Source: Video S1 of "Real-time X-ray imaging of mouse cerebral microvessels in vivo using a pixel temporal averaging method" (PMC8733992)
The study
The authors image blood vessels in the brains of live, anaesthetised adult male ICR mice with synchrotron X-rays (33.2 keV), and compare ways of processing the image sequences.

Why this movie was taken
It shows the perfusion of contrast agent processed by the conventional method, temporal subtraction, as the comparison for the authors' own method. An iodine contrast agent (180 µL, 133.3 µL per s) was injected into the internal carotid artery, with the injection synchronised to the detector. A mask image taken without contrast agent is subtracted, so grey level reports the change in X-ray absorption relative to the mask; contrast agent appears lighter than the mid-grey background. Single panel, no labels, clock or scale bar. The detector recorded 30 frames per s (about 33 ms apart, if every frame was kept). Detector pixels are 6.5 µm (2048 × 788); the movie is scaled down, so if uncropped the field is about 13 × 5 mm.

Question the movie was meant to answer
When and where does contrast agent appear in the vessels, and how do the vessels and background look over time with conventional subtraction?

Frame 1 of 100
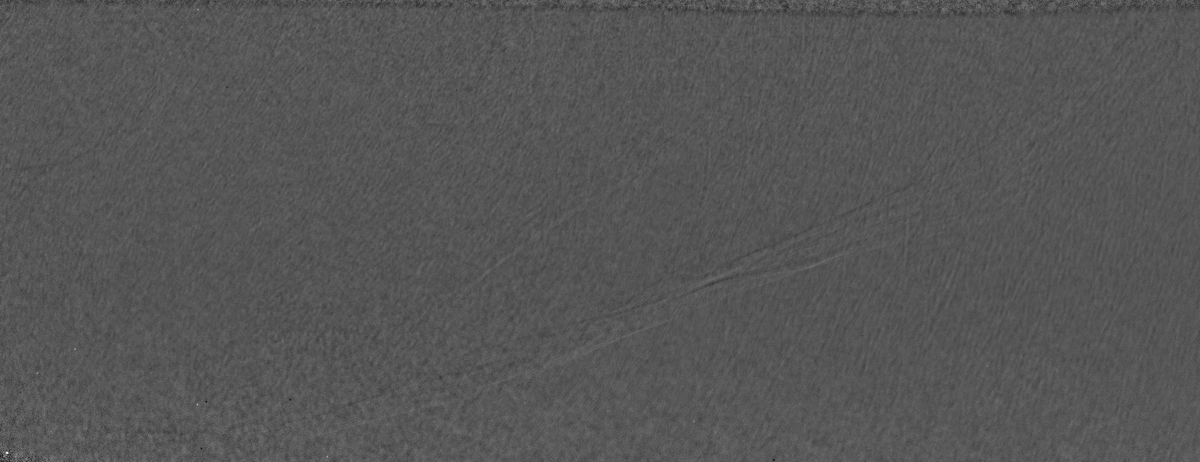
The system is the blood supply of a living, anaesthetised mouse's brain. The internal carotid artery feeds the arterial circle at the brain's base, whose cerebral arteries branch over the cortex and send arterioles inward. Capillaries there exchange oxygen, glucose and waste with the tissue, and veins drain the blood to the dural sinuses. Blood and brain absorb these X-rays almost equally, so vessels stay hidden until iodine replaces or mixes with the blood. The experiment therefore asks which vessels the iodine reaches, and in what order. The injection should last about 1.35 s, roughly 40 frames, and its rate probably far exceeds normal carotid flow in a mouse, so filling will reflect injection pressure as well as the heart's own pumping.

At this moment the vessels carry no detectable iodine: no lighter, branching tree stands out from the even, grainy background, and the close-up shows only fine texture. The oblique streaks are thin, paired light and dark lines rather than filled tubes, so they are probably edges of skull or other dense tissue that shifted slightly since the mask, perhaps with breathing or the pulse. Blood is presumably flowing, but this frame cannot show it.

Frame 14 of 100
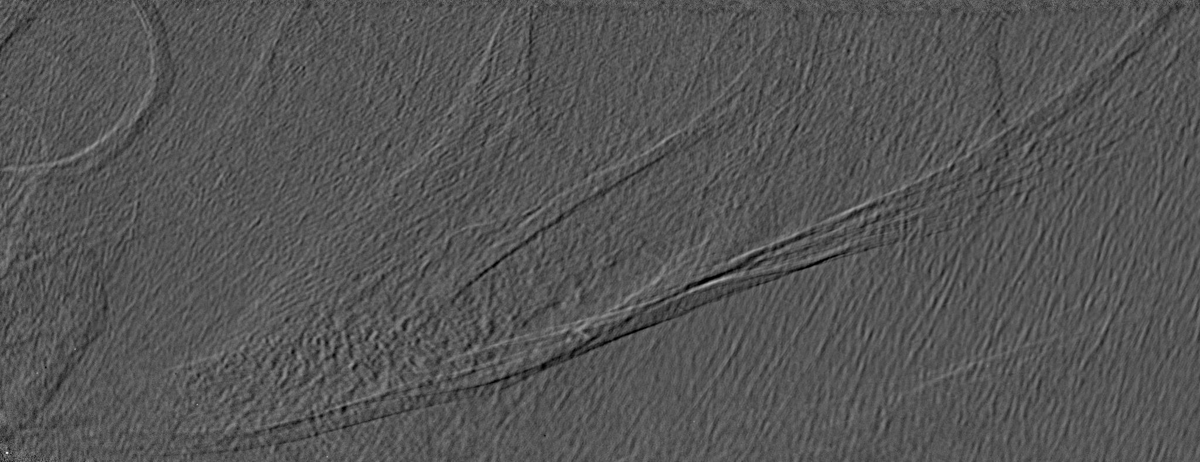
The animal's head has shifted as a whole, while its cerebral vessels still show no recognisable iodine. Between frames 7 and 10, at most about 0.1 s if every frame was kept, the skull's curved edges, a rounded structure at the field's edge and the granular region, probably spongy or finely folded bone, all became sharp together, and they remain displaced. Paired light and dark borders throughout the head fit tissue moving against the mask. Iodine should instead fill branching tubes with a light core, advancing from the large arteries.

A breath could tug the head this way, as could the recoil or pressure rise when injection starts; a return to register would favour breathing, a lasting offset the injection. The fainter skull edges earlier came and went within a few frames, so smaller pulse-driven movement is possible, though the sampling cannot establish its rhythm. Misregistration now masks fine vessels, so a little iodine could already be present unseen.

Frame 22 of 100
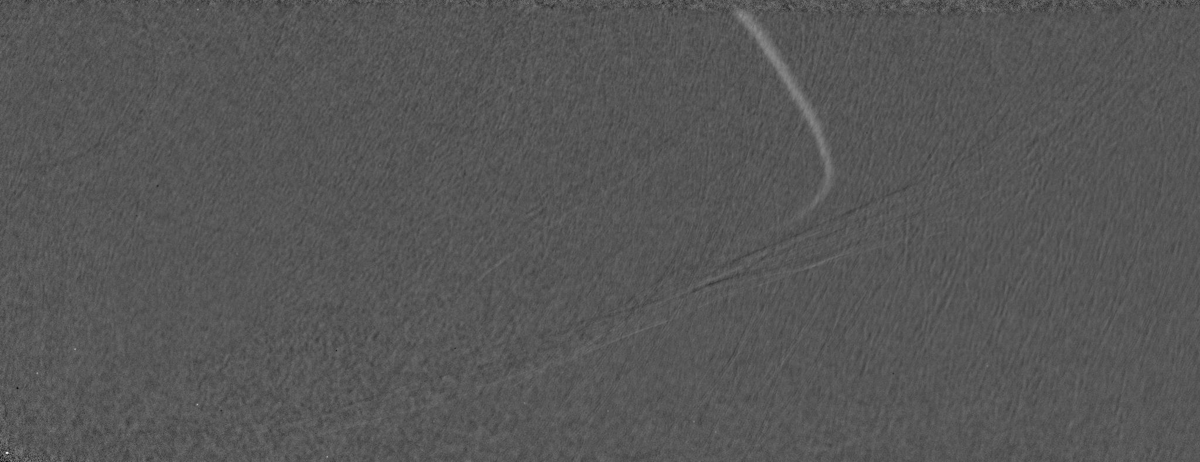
Iodine has entered the brain's arterial supply, beginning to fill one large artery from the field's edge. The vessel shows faintly in frame 21, and one frame later it is a bright, smooth, unbranched tube that bends sharply and fades at its far end. The fading probably marks the advancing front, where fast central flow carries iodine into blood that still lines the wall. The artery is probably the internal carotid or a main branch, though this view cannot identify it. If the field is uncropped and no frames were dropped, the front advanced about 2 mm in 33 ms, roughly 65 mm/s. In a lit stream about 0.12 mm wide that is under 1 µL/s, far below the injector's setting, so delivery may still be ramping up or most of it is going elsewhere.

The head returned to register by frame 17, before iodine appeared, which favours a breath over injection recoil. The clean frames that followed show no detectable iodine, easing my worry that some was hidden; the faint skull edges fit small residual movements.

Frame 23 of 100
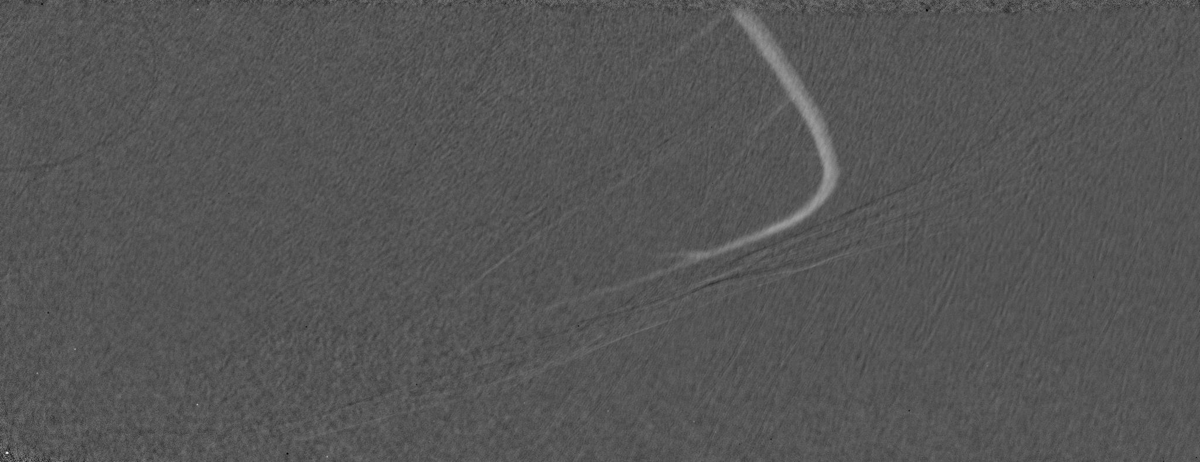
The iodine column is now filling the artery more fully and passing into its branches. Past the bend, the artery appears to fork, with one daughter filling as a long, tapering streak and the other as a short, faint stub. Two hair-thin lines that meet the trunk before the bend are probably side branches, since they appear along with the iodine.

The faintest leading edge covered about 2.7 mm in one frame, roughly 80 mm/s on the earlier scale assumptions, while the better filled column behind it advanced about 1.8 mm, or 55 mm/s. This stretching of the front fits iodine racing ahead in the central stream. It does not establish that flow is accelerating. The trunk's lit width has grown from about 0.12 to 0.17 mm, as expected if iodine went down the centre first and is now replacing the slower blood near the wall. Pressure stretching the artery could add to it, but its unfilled wall was never visible. Even at this width and the faster speed, the trunk carries only about 2 µL/s.

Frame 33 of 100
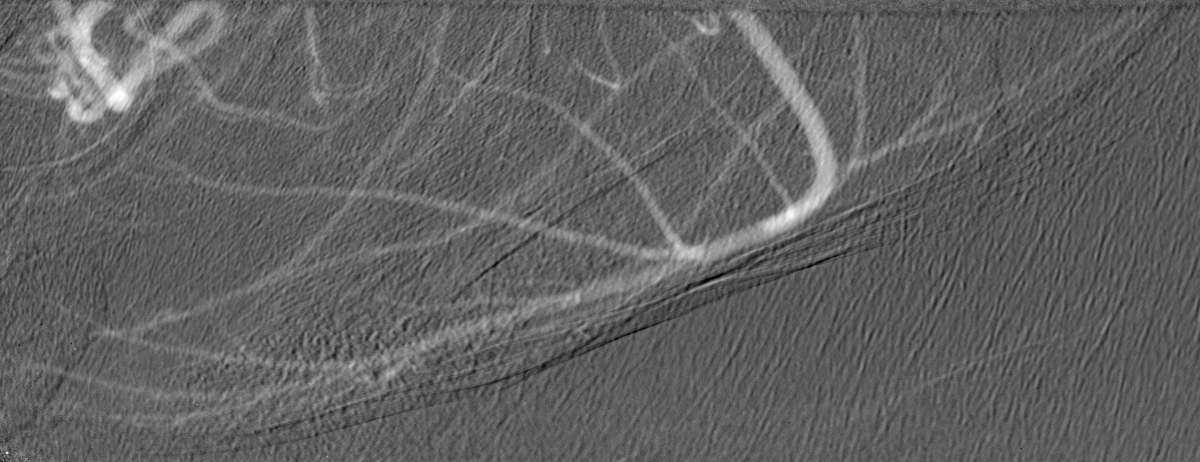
Iodine is spreading through the arterial tree, fast along the main branches by frame 26 and then more gradually into finer and more distant vessels. Past the bend, the short stub proves to be one of at least two branches leaving the same site. The earlier hair-thin lines persist and support real arteries, though some may cross the trunk at another depth rather than join it.

A separate set of arteries starts filling at frame 25, about four frames (0.13 s) after the trunk, and lights up successive loops. It probably has a longer route from the carotid; its bright spot may be an artery bending along the beam or several overlapping. These coils could supply tissue outside the brain, but one projection cannot settle that.

Draining veins are not recognisable. Tissue between the resolved vessels is only slightly lighter than before filling, so iodine may just be reaching arterioles. The head shifted again by frame 28, about 0.65 s after the first shift began, strengthening the case for breathing. Its bone edges now obscure the finest vessels.

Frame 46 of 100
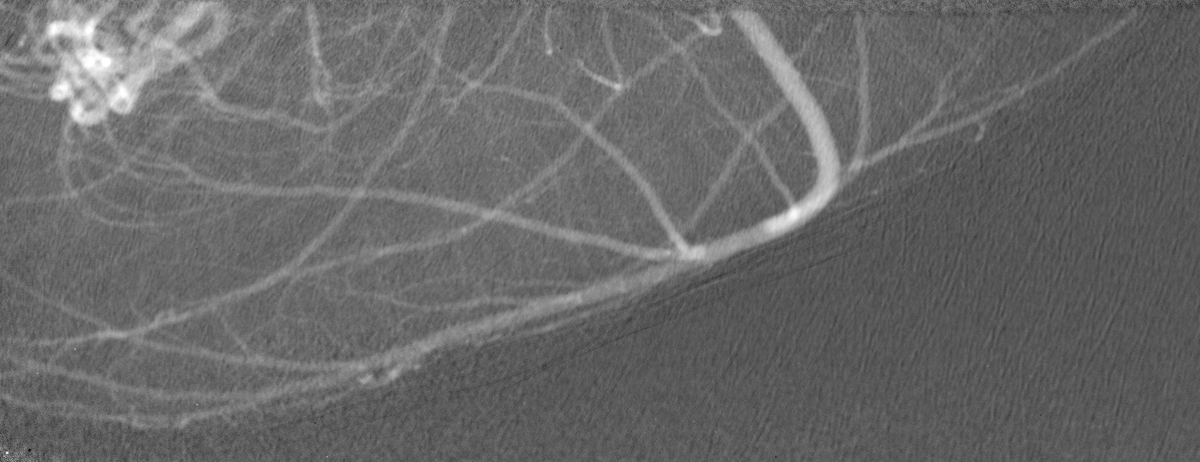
Iodine is now reaching vessels too fine to resolve, while the larger arteries stay steadily filled. Once the head returned to register by frame 37, a dense network of thin branches became visible. Some had probably filled earlier, hidden by bone edges, so their sudden appearance does not time their filling. A diffuse lightening climbs steadily inside the head, from a trace about 0.4 s after iodine first appeared to an obvious blush by 0.8 s, but not in the unperfused region beyond it. This probably reports arterioles and capillaries filling, though scalp and other overlying tissue may contribute.

The trunk's course and width barely change, which suggests that inflow has reached a plateau. The coiled arteries grow steadily more opaque until frame 45. Then, at frame 46, one rounded profile abruptly develops a darker centre inside a lighter rim. If this bend points along the beam, less opaque blood may be entering its fast core first, but slight movement could also produce a rim. No separate draining veins are identifiable yet.

Faint skull edges at frames 43–45 match the small movements seen between breaths. The larger shift begins to return only at frame 46, about 0.65 s after the last began, as another breath would.

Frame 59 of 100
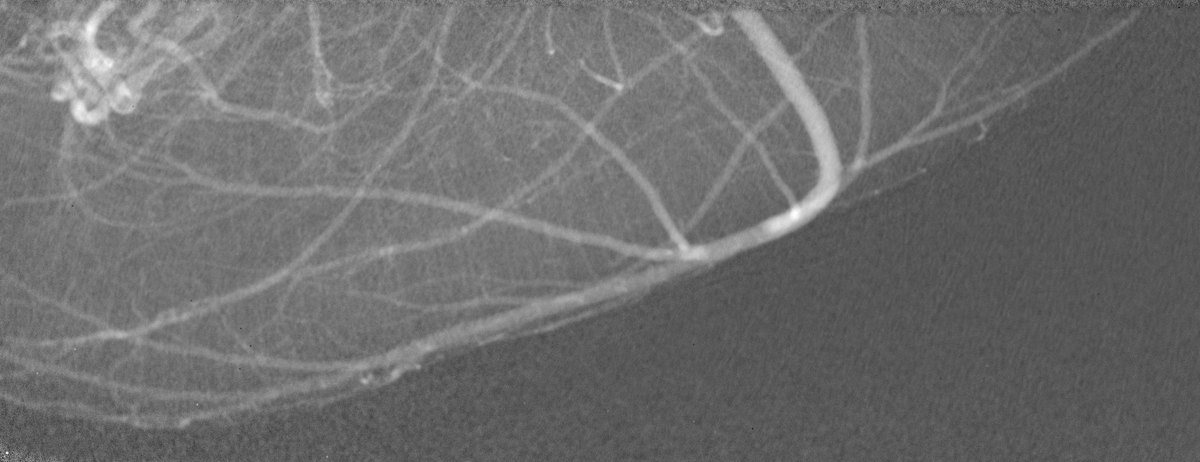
Iodine is building up in the microcirculation while the main arteries stay filled. With the head back in register by frame 56, the tissue between resolved vessels is lighter than at frame 46, against nearly unchanged background outside the perfused region. This supports progressive filling of arterioles and capillaries, and perhaps of the smallest venules. No separate draining veins are recognisable, so venous outflow remains unproven.

The coiled arteries now pulse instead of holding a plateau. One bend is densest at frames 45, 51 and 56 and palest at 47, 53 and 58, a cycle of about 0.18 s, or 330 per minute. The loop upstream refills about a frame before the bend at 54–56, so a dense slug is travelling along the vessel; slight movement cannot explain that order. Heartbeats are probably sending alternating proportions of iodine and unlabelled blood through the coils, somewhat slower than the 430–455 beats per minute reported in other anaesthetised mice (PMC11272658). The blood may come from the native carotid stream or a collateral artery. The trunk's steadiness argues against a global fall in supply, although the injection should end soon, or may already have ended if the pump started well before iodine appeared.

The third head shift fades about 0.65 s after the second, which again fits breathing.

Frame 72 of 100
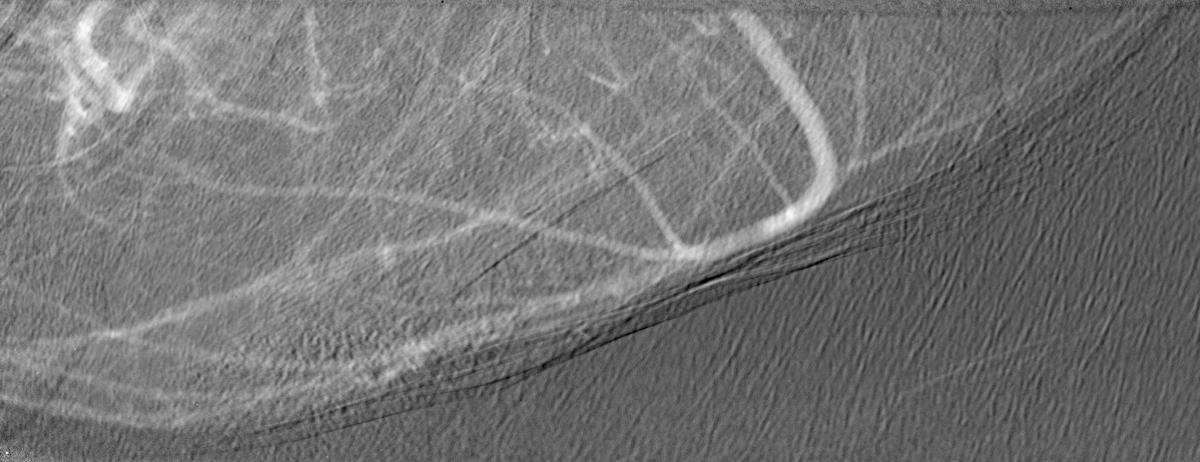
The earliest signs of venous filling emerge while iodine still fills the main arteries. From about frame 61, 1.3 s after iodine first appeared, a small tortuous vessel, a spot beside one thin artery, many fine parallel vessels and a faint band begin to lighten. They rise gradually, as drainage after capillary passage should, while the tissue blush between vessels nearly levels off. They are still faint when streaks return at frame 66.

The trunk keeps its calibre and most of its opacity at frame 72, about 1.7 s after iodine appeared, against a nominal 1.35 s injection. Delivery may be tailing off slowly as pressure stored in the catheter relaxes, or the catheter may hold back the native carotid blood that would clear the trunk.

The coiled arteries keep pulsing on the same 0.18 s cycle. The bend is dense near frames 62, 67 and 73 and pale near 64 and 70, so the thick filled segment at 72 is one passing slug.

The streaks begin again about 0.65 s after the last onset, roughly 92 per minute, within the range for anaesthetised mice (PMC4858227). The same texture appears outside the perfused region with equal strength and timing at each shift, so fur, scalp or other material moving with the head is likelier than an unstable beam.

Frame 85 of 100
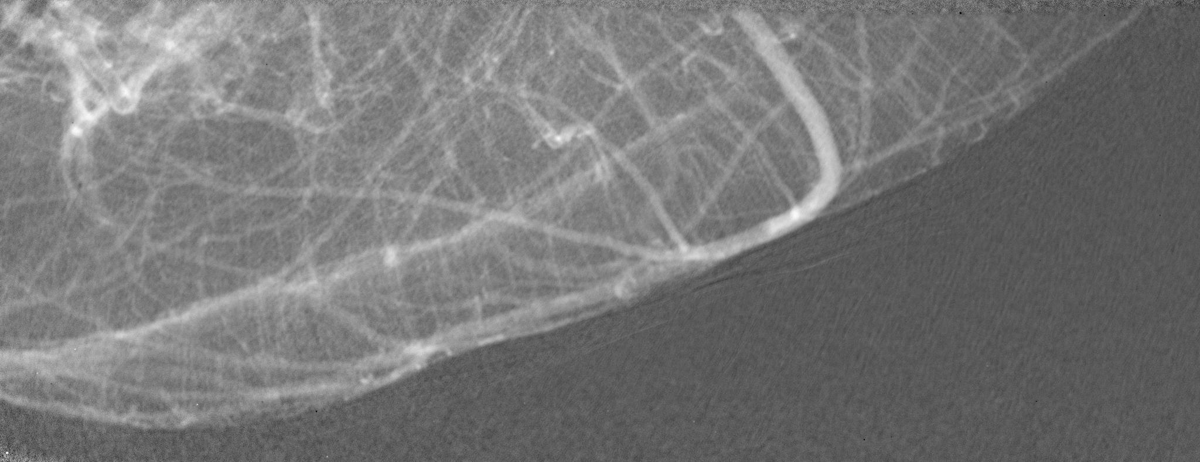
Iodine has crossed the microcirculation and is probably collecting in veins. Once the streaks clear, by frame 76, a broad, soft-edged band about 0.35 mm across is plain alongside and beyond one of the thinner arteries. It strengthens through frame 85, about 2.1 s after iodine first appeared, and fine, roughly parallel vessels and larger tributaries that run up to it brighten too. Late, gradual filling and greater width than the neighbouring artery fit a large surface vein or dural sinus collecting from smaller veins.

The diffuse blush between vessels has almost levelled off, except for a slow rise in the wedge between this band and the outer vessels. Arteriolar and capillary filling is therefore near its plateau while the veins still gain iodine.

The trunk remains filled at similar width but is losing contrast against the tissue, and its outer branch has dimmed by about a quarter since frame 65. At frames 82–83 a dimmer stripe briefly splits the trunk just beyond the bend and is gone by 85. Some unlabelled blood is probably entering in separate streams, an early sign of washout. The coiled arteries still pulse: one bend is densely filled at frame 84 and pale again at 85.

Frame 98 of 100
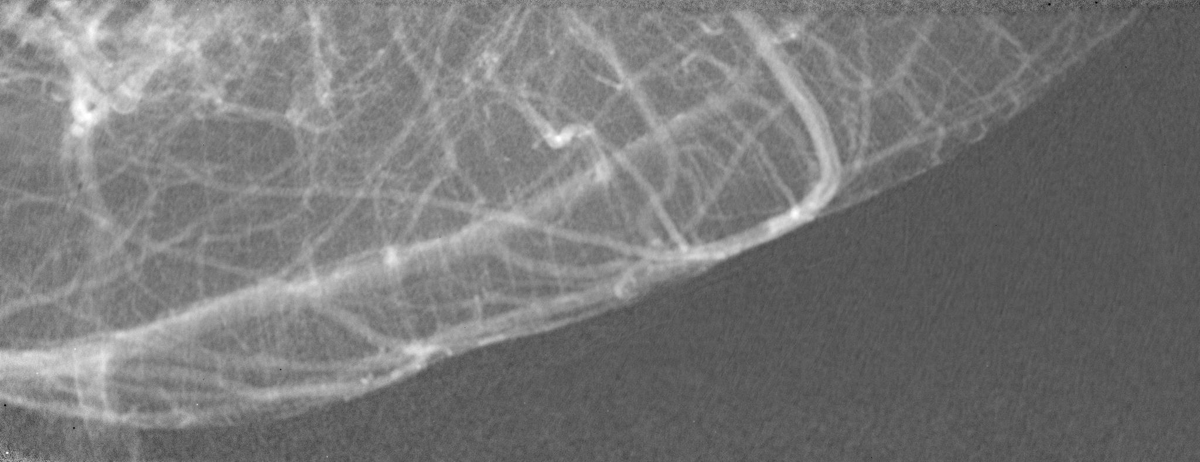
The circulation is shifting from arterial filling to venous outflow, about 2.6 s after iodine first appeared. The broad band I took for a vein has brightened further, and a new channel, roughly 0.3 mm wide, gradually appears where it approaches the field's edge, supporting a venous sinus with a tributary or outlet. One side of this channel lights first, and by frames 96 and 98 it has two bright margins around a dimmer core. Iodine-bearing streams from tributaries probably hug the wall while unlabelled blood still occupies the centre, although two parallel veins could look similar. From about frame 91 a faint continuation also extends past the edge of the blush, so iodine may be leaving the perfused region there. Other vessels deeper in the head, below the coiled arteries, also become broader and more distinct, probably as iodine reaches veins there.

Meanwhile the arterial trunk has dimmed before its bend and turned streaky, with two streams visible there at frame 98, while the segment beyond the bend stays dense. The outer branch stays faint without clear further loss. Unlabelled blood is therefore now washing into the trunk, well after the planned injection ended. The coiled arteries keep their 0.18 s pulse, and a fifth breath-like shift at frames 86–95 keeps the 0.65 s rhythm.

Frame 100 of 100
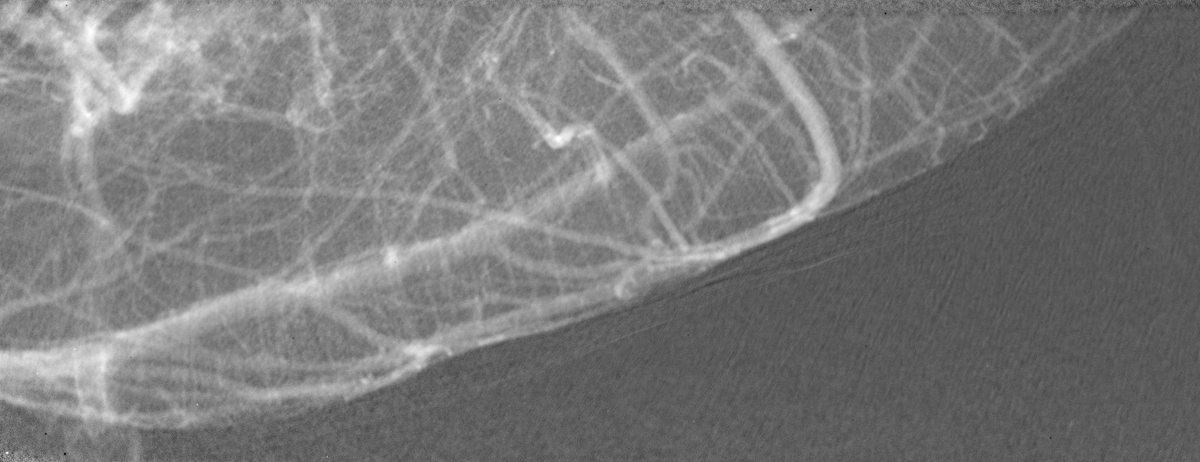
Arterial supply remains uneven at the end of the recording, about 2.6 s after iodine first appeared, while venous drainage continues. Among the coiled arteries, one V-shaped bend that had only a pale rim at frame 98 is densely filled by frame 100. The same bend was last dense at frame 95, so this is the next turn of the 0.18 s cycle and fits a heartbeat pushing a residual iodine-rich slug through a stream of mostly unlabelled blood. The slight head or fur movement at frame 99 could alter edges, but would hardly fill a whole lumen.

In the trunk, the two streams seen before the bend at frame 98 blend together, while a darker stripe now splits the segment beyond the bend lengthwise. The unlabelled stream has probably been carried round the bend within one or two frames, staying separate from the iodine beside it. Washout is therefore pulsatile and incomplete.

The broad, probably venous band holds its level and its side channel still brightens slightly, as expected if tissue drains more slowly and smoothly than arteries fill.

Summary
The brain's arteries deliver blood to arterioles and capillaries, and veins collect it. Iodine injected into the internal carotid artery labels part of that stream. Assuming every frame was kept, iodine first enters a large artery at about 0.67 s (frame 21) and reaches its branches by 0.73 s (frame 23), its leading edge travelling at roughly 65–80 mm/s, probably in the central stream. Coiled arteries follow from 0.8 s (frame 25), then finer branches. A diffuse lightening, probably arterioles and capillaries, climbs from about 1.1 s (frame 34) and nearly levels off by 2.1–2.5 s. Small, probably venous vessels and a faint band begin to lighten at about 2.0–2.2 s (frames 61–66), and the band is plain by 2.5 s (frame 76). Artery-to-vein delay is thus about 1.3–1.5 s to first detection, though the injection probably raised flow. By 3.2–3.3 s (frames 98–100) the trunk is dimmer before its bend and unevenly filled while venous channels stay bright. Washout is incomplete when recording ends. Vessel identities remain inferred.

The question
The movie answers it largely. The timing of arterial filling is clear: nothing is detectable through frame 20, the trunk fills in frames 21–23, and the tree fills by frame 46. Probable venous filling starts around frames 61–66, but streaks hide its growth until frame 76. Conventional subtraction shows large vessels well and keeps fast events. Its background keeps grain and paired edges at frames 8–16, 27–36, 46–55, 66–76 and 86–95, a steady 0.65 s rhythm that fits breathing and hides fine vessels. Overlapping blush and vessels also limit depth and identity. Because subtraction hides unperfused tissue, the dark region outside the blush may include skull or scalp. In the paper's averaged version (Video S2) the streaks are gone and fine vessels and veins stay visible throughout, but the trunk brightens gradually from frame 17 and the fast pulsing in the coils is reduced to less than a third, so timing is blurred.

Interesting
1. Opacity in the coiled arteries pulses every 0.18 s (about 330 per minute) from frame 46 to the end, as dense slugs pass from loop to loop, while the trunk stays far steadier. Heartbeats probably mix native or collateral blood into the iodine once injection pressure no longer dominates. Pulsing: sure, given the assumed frame rate; heartbeat: fairly sure; source of the blood: speculative. Test with ECG-synchronised imaging and brief occlusion of the other carotid.

2. The trunk stays filled beyond the planned 1.35 s injection, then is split by brief dimmer streams (frames 82–83, 98–100). Slow pressure release from the catheter, or blocked native inflow, could delay washout, with poorly mixed streams following. Delay: moderately sure, given the assumed frame rate and unknown pump start; cause: unsure. Test by recording catheter pressure and varying injection rate.

3. A late channel joins or crosses the venous band, showing bright margins around a dimmer core (frames 96–100). From about frame 91 a faint continuation passes beyond the blush edge. It could be a vein with wall-hugging tributary streams that leaves the perfused region, or two parallel veins. Low confidence. Test with two-angle or tomographic imaging and vascular casts.

